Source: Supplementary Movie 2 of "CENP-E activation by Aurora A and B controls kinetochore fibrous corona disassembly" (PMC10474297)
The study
The authors film dividing human U2OS cells to ask how phosphorylation by the kinases Aurora A and Aurora B affects CENP-E, a kinesin that moves towards microtubule plus ends and is part of the outer layer of kinetochores. They compare wild-type (WT) CENP-E with T422A, a mutant that cannot be phosphorylated at the Aurora A/B site, threonine 422.

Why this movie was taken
To look at the role of Aurora A. All cells are in STLC, which inhibits Eg5 so that spindles have one pole. Three rows, from top: WT + STLC; T422A + STLC; WT + STLC + MLN8054 (Aurora A inhibitor). Left column: GFP-CENP-E alone (grey). Right column: merge of GFP-CENP-E (green), DNA (H2B-RFP, blue) and tubulin (SiR-tubulin, red). Spinning-disk confocal, maximum projections of z-stacks. Clock in hour:min, 00:00 to 00:39; 14 frames, so about 3 min apart if evenly spaced. No scale bar.

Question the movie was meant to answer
Where is GFP-CENP-E over time in each of the three conditions, and do they differ?

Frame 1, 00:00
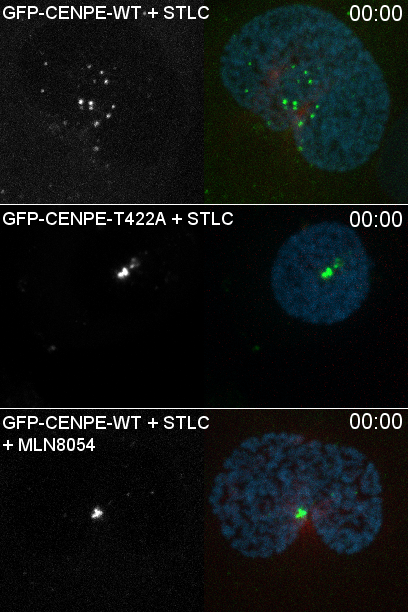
CENP-E is a plus-end-directed kinesin. In mitosis it normally joins the outer kinetochore after nuclear envelope breakdown and helps carry chromosomes lying near a spindle pole toward the equator. In earlier work, Aurora A and B phosphorylated it at T422, and Aurora A was most active around the poles. STLC blocks Eg5, so the centrosomes cannot separate and chromosomes will surround a single pole, within reach of Aurora A. T422A removes the phosphorylation site, while MLN8054 removes the kinase activity. If Aurora A acts mainly through T422, the two should look alike.

All three cells still appear to be before nuclear envelope breakdown: H2B fills smooth-edged nuclei, with no separate chromosomes and no spindle. The chromatin is most coarsely condensed in the MLN8054 cell, suggesting prophase. Its microtubules focus at a nuclear indentation, probably the centrosomes, and CENP-E sits there as one compact cluster. T422A is also concentrated in a tight cluster with a fainter neighbour; tubulin is very dim, but its weak maximum lies beside the cluster, so a centrosomal pool is likely, although the projection cannot show depth. The WT cell already has two separate microtubule foci over its nucleus, and CENP-E is spread around and between them as about a dozen small foci. These are probably cytoplasmic pools rather than kinetochores. The difference therefore precedes spindle assembly, although each condition is a single cell.

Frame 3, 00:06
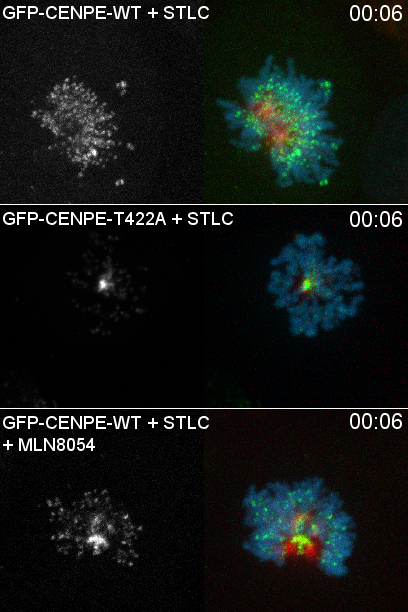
All three cells have passed nuclear envelope breakdown, and CENP-E has loaded onto kinetochores: small, often paired foci now stud the condensed chromosomes. The MLN8054 cell got there first, with scattered foci by 00:03; WT and T422A followed by 00:06. Kinetochore recruitment therefore does not strictly require T422 phosphorylation, nor, as far as the drug blocks it, Aurora A activity.

The conditions differ at the pole. In WT, the two tubulin asters have drawn about 30% closer since 00:00, as expected when Eg5 cannot hold them apart. CENP-E forms a broad shell of kinetochores around them, chromosome arms point outward, and the aster centres hold little CENP-E. T422A keeps its dominant cluster on faint tubulin, supporting a pole-associated pool; its kinetochores look dim beside it. With MLN8054, the cluster has spread into a crescent over the dense aster while kinetochores also fill. Its microtubules loop around a tubulin-poor gap that has shrunk since 00:03, with a weaker CENP-E patch on the far side, so this pole is still gathering.

T422 phosphorylation lowers CENP-E's affinity for microtubules in other work (reviewed in PMC5372006). Unphosphorylated CENP-E may therefore bind too tightly to leave the minus ends, or keep being delivered there, perhaps by dynein. The frames cannot separate these.

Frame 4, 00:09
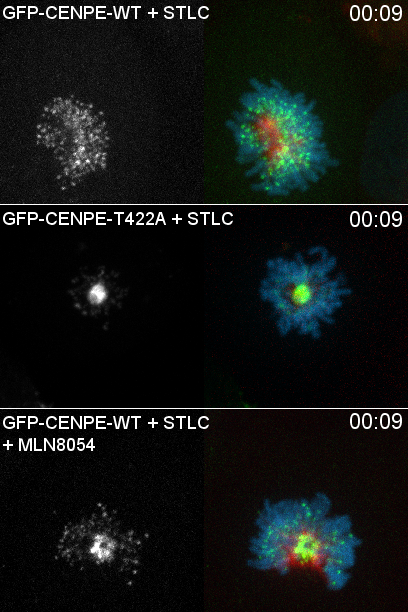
The monopolar spindles are now gathering their chromosomes, and CENP-E is accumulating at the pole where phosphorylation is blocked. In WT, the outlying kinetochore pairs have joined the main group within about 3 min and the chromosome mass is more compact. This fits poleward transport after microtubule capture, typically by dynein. The two aster centres lie closer still, joined by a continuous tubulin band, and CENP-E remains mostly as separate kinetochore foci around it, with some brighter foci along one side.

In T422A, chromosomes form a rosette with arms outward, and the small polar cluster has grown into a large, bright ball at its centre, largely free of DNA. Clustered kinetochores alone are therefore an unlikely explanation; dim foci still surround it. In MLN8054, the crescent has become a thick, uneven ring around the closing tubulin-poor gap within the aster, while many kinetochores stay peripheral and labelled.

The T422A polar signal at least doubles in this one interval, which favours active delivery over mere retention of the original cluster. It gains more than the surrounding kinetochores lose, so the motor must also come from elsewhere, probably the cytoplasm. Kinetochores could still act as a relay, loading CENP-E and having it stripped off by dynein; these frames cannot say.

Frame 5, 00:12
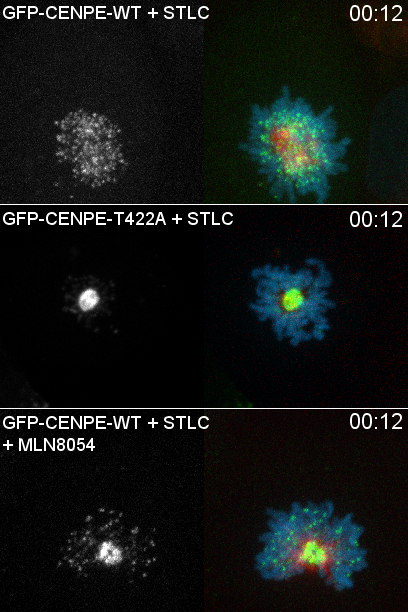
The two conditions with blocked phosphorylation are consolidating a polar pool of CENP-E, while WT still keeps the motor on kinetochores. In T422A, the central ball is larger and holds about a quarter more signal, still with dimmer patches beside a brighter band, and the surrounding kinetochore foci have faded slightly. In MLN8054, the uneven ring has tightened into a compact body with a small dim core. That core is also poor in tubulin, and tubulin-dense foci flank it, so CENP-E seems packed among the converging minus ends around a residual gap. Many outer kinetochores remain distinctly labelled.

In both cells the kinetochores lose far less signal than the pole gains. Stripping of a fixed kinetochore pool, perhaps by dynein, therefore cannot supply all the polar CENP-E; kinetochores may be reloading from the cytoplasm as they are stripped, or the cytoplasm may feed the pole directly. The weaker kinetochores in T422A could reflect incomplete Aurora A inhibition in the other cell, or Aurora B still phosphorylating T422 at its kinetochores.

The WT chromosomes have drawn into a rounder rosette, with CENP-E foci now more evenly spread over the spindle, probably kinetochores above and below it in projection. No polar ball forms, so chromosomes gathering around one pole are not enough to produce it.

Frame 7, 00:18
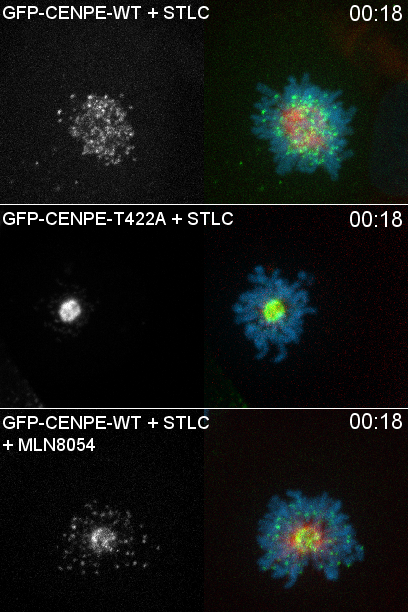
The polar pool of CENP-E is now behaving differently in the two blocked conditions. With MLN8054 it dims steadily and becomes a looser, granular patch over the aster, while the outer kinetochores stay clearly labelled. Bleaching alone should have dimmed both, so CENP-E is probably leaving the pole faster than it arrives. Residual Aurora A, or Aurora B, may still phosphorylate some of the WT protein and let it walk outward, but the frames show no such movement directly. The chromosomes also close around the pole, narrowing the gap on one side of the rosette.

T422A cannot be rescued in that way: its ball stays compact and about the same size, only slightly more mottled, with very faint kinetochores around it. Accumulation therefore seems near a plateau, with most of the visible motor already at the pole.

WT CENP-E remains on discrete kinetochores around a pole containing little of it. Two tubulin-dense centres are still distinguishable there, so the asters have not fully merged.

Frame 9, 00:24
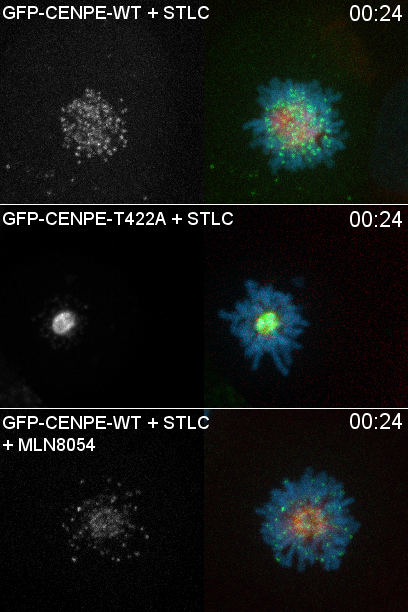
With MLN8054, the cell keeps losing its polar CENP-E pool: the compact body loosens by 00:21 and by 00:24 is a dim, grainy haze spread over the aster. The pool loses nearly half its signal in these 6 min, while the outer kinetochores dim by only about an eighth. The WT kinetochores and the T422A ball dim by about the same eighth, so bleaching may explain that shared loss but not the emptying pole. CENP-E is probably being released from the pole or moving outward along microtubules. Aurora A inhibition therefore causes only a transient accumulation in this cell, consistent with residual kinase activity or Aurora B compensating. The chromosomes now form an almost complete rosette, so the pool disperses while the pole itself persists.

T422A still holds its dense polar ball, slightly more oval and uneven, with faint kinetochores around it. Blocking the site itself thus gives the more lasting retention, although that bright ball makes weak kinetochores hard to judge.

In WT the distribution is steady, with CENP-E on slowly dimming kinetochores around the aster in an increasingly even rosette.

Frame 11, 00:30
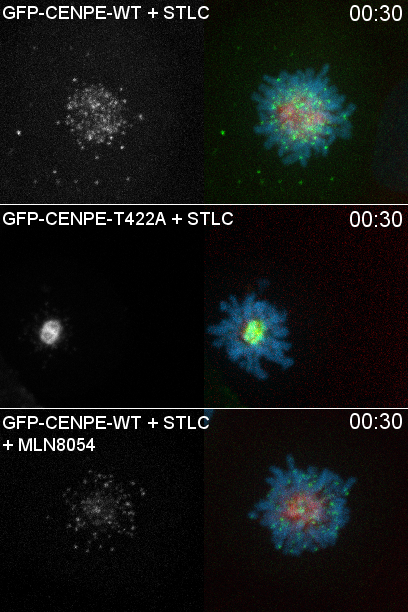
The MLN8054 cell has now lost most of its polar CENP-E pool, and its clearance is levelling off. The haze over the aster thins to about a quarter of its 00:12 peak by 00:27 and changes little by 00:30, while CENP-E still marks kinetochores around the rosette. A weak excess remains at the centre of the aster, so the cell approaches the WT pattern, in which CENP-E is spread evenly across the spindle, without quite reaching it. The kinetochores do not brighten as the pool shrinks, so the released motor probably disperses into the cytoplasm or exchanges at kinetochores too diffusely to see; bleaching could hide a modest gain. The aster stays tubulin-rich, so loss of its microtubules does not explain the release.

T422A keeps its compact ball, in which two dimmer lobes now flank a brighter band. Such patches have been present since the ball formed, so they may reflect how the motor packs around the two unseparated centrosomes, which are not marked here. The ball's total signal barely changes: there is no sign of net escape, and the surrounding kinetochores remain very faint.

WT CENP-E stays on kinetochores with no polar build-up. The lasting contrast is therefore between T422A and both WT-protein cells, with Aurora A inhibition mainly delaying clearance in this one cell.

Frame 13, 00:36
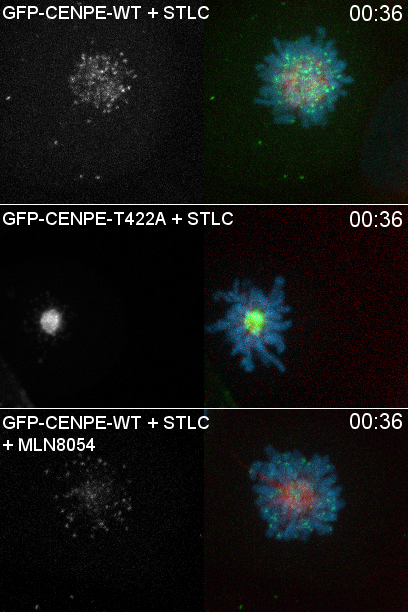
All three cells keep steady CENP-E distributions, and T422A remains the only one with a dense polar pool. Its ball is slightly more even than at 00:30 but still has a dimmer side, and its total signal is unchanged, so its contents rearrange or turn without net release. The chromosome arms around it splay outward more separately, probably pushed by chromokinesins along the aster's microtubules. The spindle thus still exerts outward force on chromosomes while its CENP-E stays at the pole.

With MLN8054, a weak grainy haze persists over the tubulin-rich aster, and separate foci still mark the outer kinetochores. A thin microtubule bundle, already pointing outward at 00:33, has lengthened by 00:36 to reach well beyond the chromosomes. It passes a chromosome at the rosette's edge that carries a CENP-E focus, a possible track for outward transport, though no movement along it is seen.

The WT rosette shifts as a unit after 00:33, by about a third of its diameter. The neighbouring nucleus does not follow, while some cytoplasmic CENP-E foci appear to shift the same way, so the cell itself probably moved. CENP-E travels with its kinetochores and still does not collect at the pole.

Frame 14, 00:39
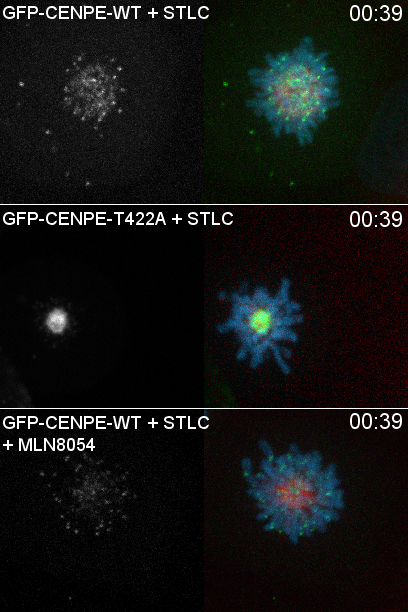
The three cells end the movie still arrested around single poles, with CENP-E distributed much as at 00:36. None has entered anaphase, as expected while faulty attachments keep the spindle checkpoint active. T422A still holds its compact ball, which moves with the rosette and so is anchored to the pole. WT CENP-E remains on kinetochores.

In the MLN8054 cell, two chromosomes now project farther from the rosette, near where the thin microtubule bundle passed at 00:36, each with a CENP-E focus toward its inner end. The bundle itself is no longer visible, so it was short-lived or moved. Kinetochore CENP-E or chromokinesins could have moved these chromosomes outward; one interval cannot tell which.

Overall, T422A stays at the pole, WT does not collect there, and Aurora A inhibition gives a temporary polar pool. This supports Aurora A acting through T422 to promote CENP-E's departure from the pole, with residual activity or Aurora B probably compensating, but each condition is one cell.

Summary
CENP-E walks toward microtubule plus ends, away from the pole, while its location also depends on kinetochore binding and probably on dynein-driven transport inward. At 00:00, before nuclear envelope breakdown, WT CENP-E sits in scattered foci around two separate asters, whereas the T422A and MLN8054 cells each hold a compact cluster. By 00:06 all three have broken down their envelopes and loaded CENP-E onto kinetochores. STLC keeps the spindles monopolar: the two WT asters draw together until 00:09, and chromosomes gather into rosettes.

WT CENP-E then stays on kinetochores around the pole to 00:39, dimming by about a third. T422A builds a dense polar ball by 00:09, with faint kinetochores around it, peaks by 00:12–00:15 and keeps most of it to the end. With MLN8054, a polar ring forms by 00:09, tightens by 00:12, loosens from 00:18 and falls to about a quarter of its peak by 00:27, while kinetochores stay labelled. Phosphorylation at T422 probably helps the motor leave the pole; residual Aurora A or Aurora B may explain the recovery. No cell enters anaphase.

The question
The three conditions differ. WT CENP-E occupies kinetochores and builds no polar pool (00:09–00:39). T422A concentrates at the pole throughout the monopolar stage. WT protein with MLN8054 does both, but its polar pool is temporary (strong at 00:09–00:12, weak from 00:27).

The movie answers clearly for location in these cells, but only partly for Aurora A's role. It shows one cell per condition, phosphorylation is not measured, inhibition is not verified, and the rows differ in background, so brightness can be compared only within a cell. T422A also blocks Aurora B's site, and MLN8054 is among the less selective Aurora A inhibitors (PMC4685510), so Aurora B may be partly affected too. Bleaching may explain much of the slow dimming of kinetochores. It cannot explain the MLN8054 pool, which lost nearly half its signal between 00:18 and 00:24 while its kinetochores lost about an eighth.

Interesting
First, T422A and MLN8054 cells cluster CENP-E beside microtubule foci before nuclear envelope breakdown (00:00). The paper's Movie 1 shows the same contrast without STLC: scattered WT foci, but T422A at a tubulin focus. T422 phosphorylation may already disperse the motor in prophase. Moderate confidence, because the cells may differ in stage. Test by imaging many staged cells with a centrosome marker, with and without dynein inhibition.

Second, the T422A pole gains more CENP-E than its kinetochores lose (00:06–00:12), so kinetochores may relay motor from the cytoplasm to the pole. Other movies of the paper support stripping by kinetochore dynein: T422A comets run poleward (Movie 3), T422A stays on kinetochores in nocodazole (Movie 4), and Spindly depletion keeps it there with little at the poles (Movie 5). Moderate confidence for the relay. Poleward microtubule flux is an alternative, proposed for drug-inhibited CENP-E, whose polar build-up in monopolar cells did not need ZW10 (PMC10630089). Test by photoactivating CENP-E at kinetochores, and by depleting Spindly or slowing flux in STLC.

Third, the WT cell gains discrete CENP-E foci away from the chromosomes, from almost none at 00:09 to about ten at 00:30–00:33. They could be motor assemblies that walked out along astral microtubules, or cytoplasmic aggregates, since nocodazole cells in Movie 4 also contain such bodies. Low confidence. Test by fast imaging with EB3, and with nocodazole or a CENP-E motor inhibitor.

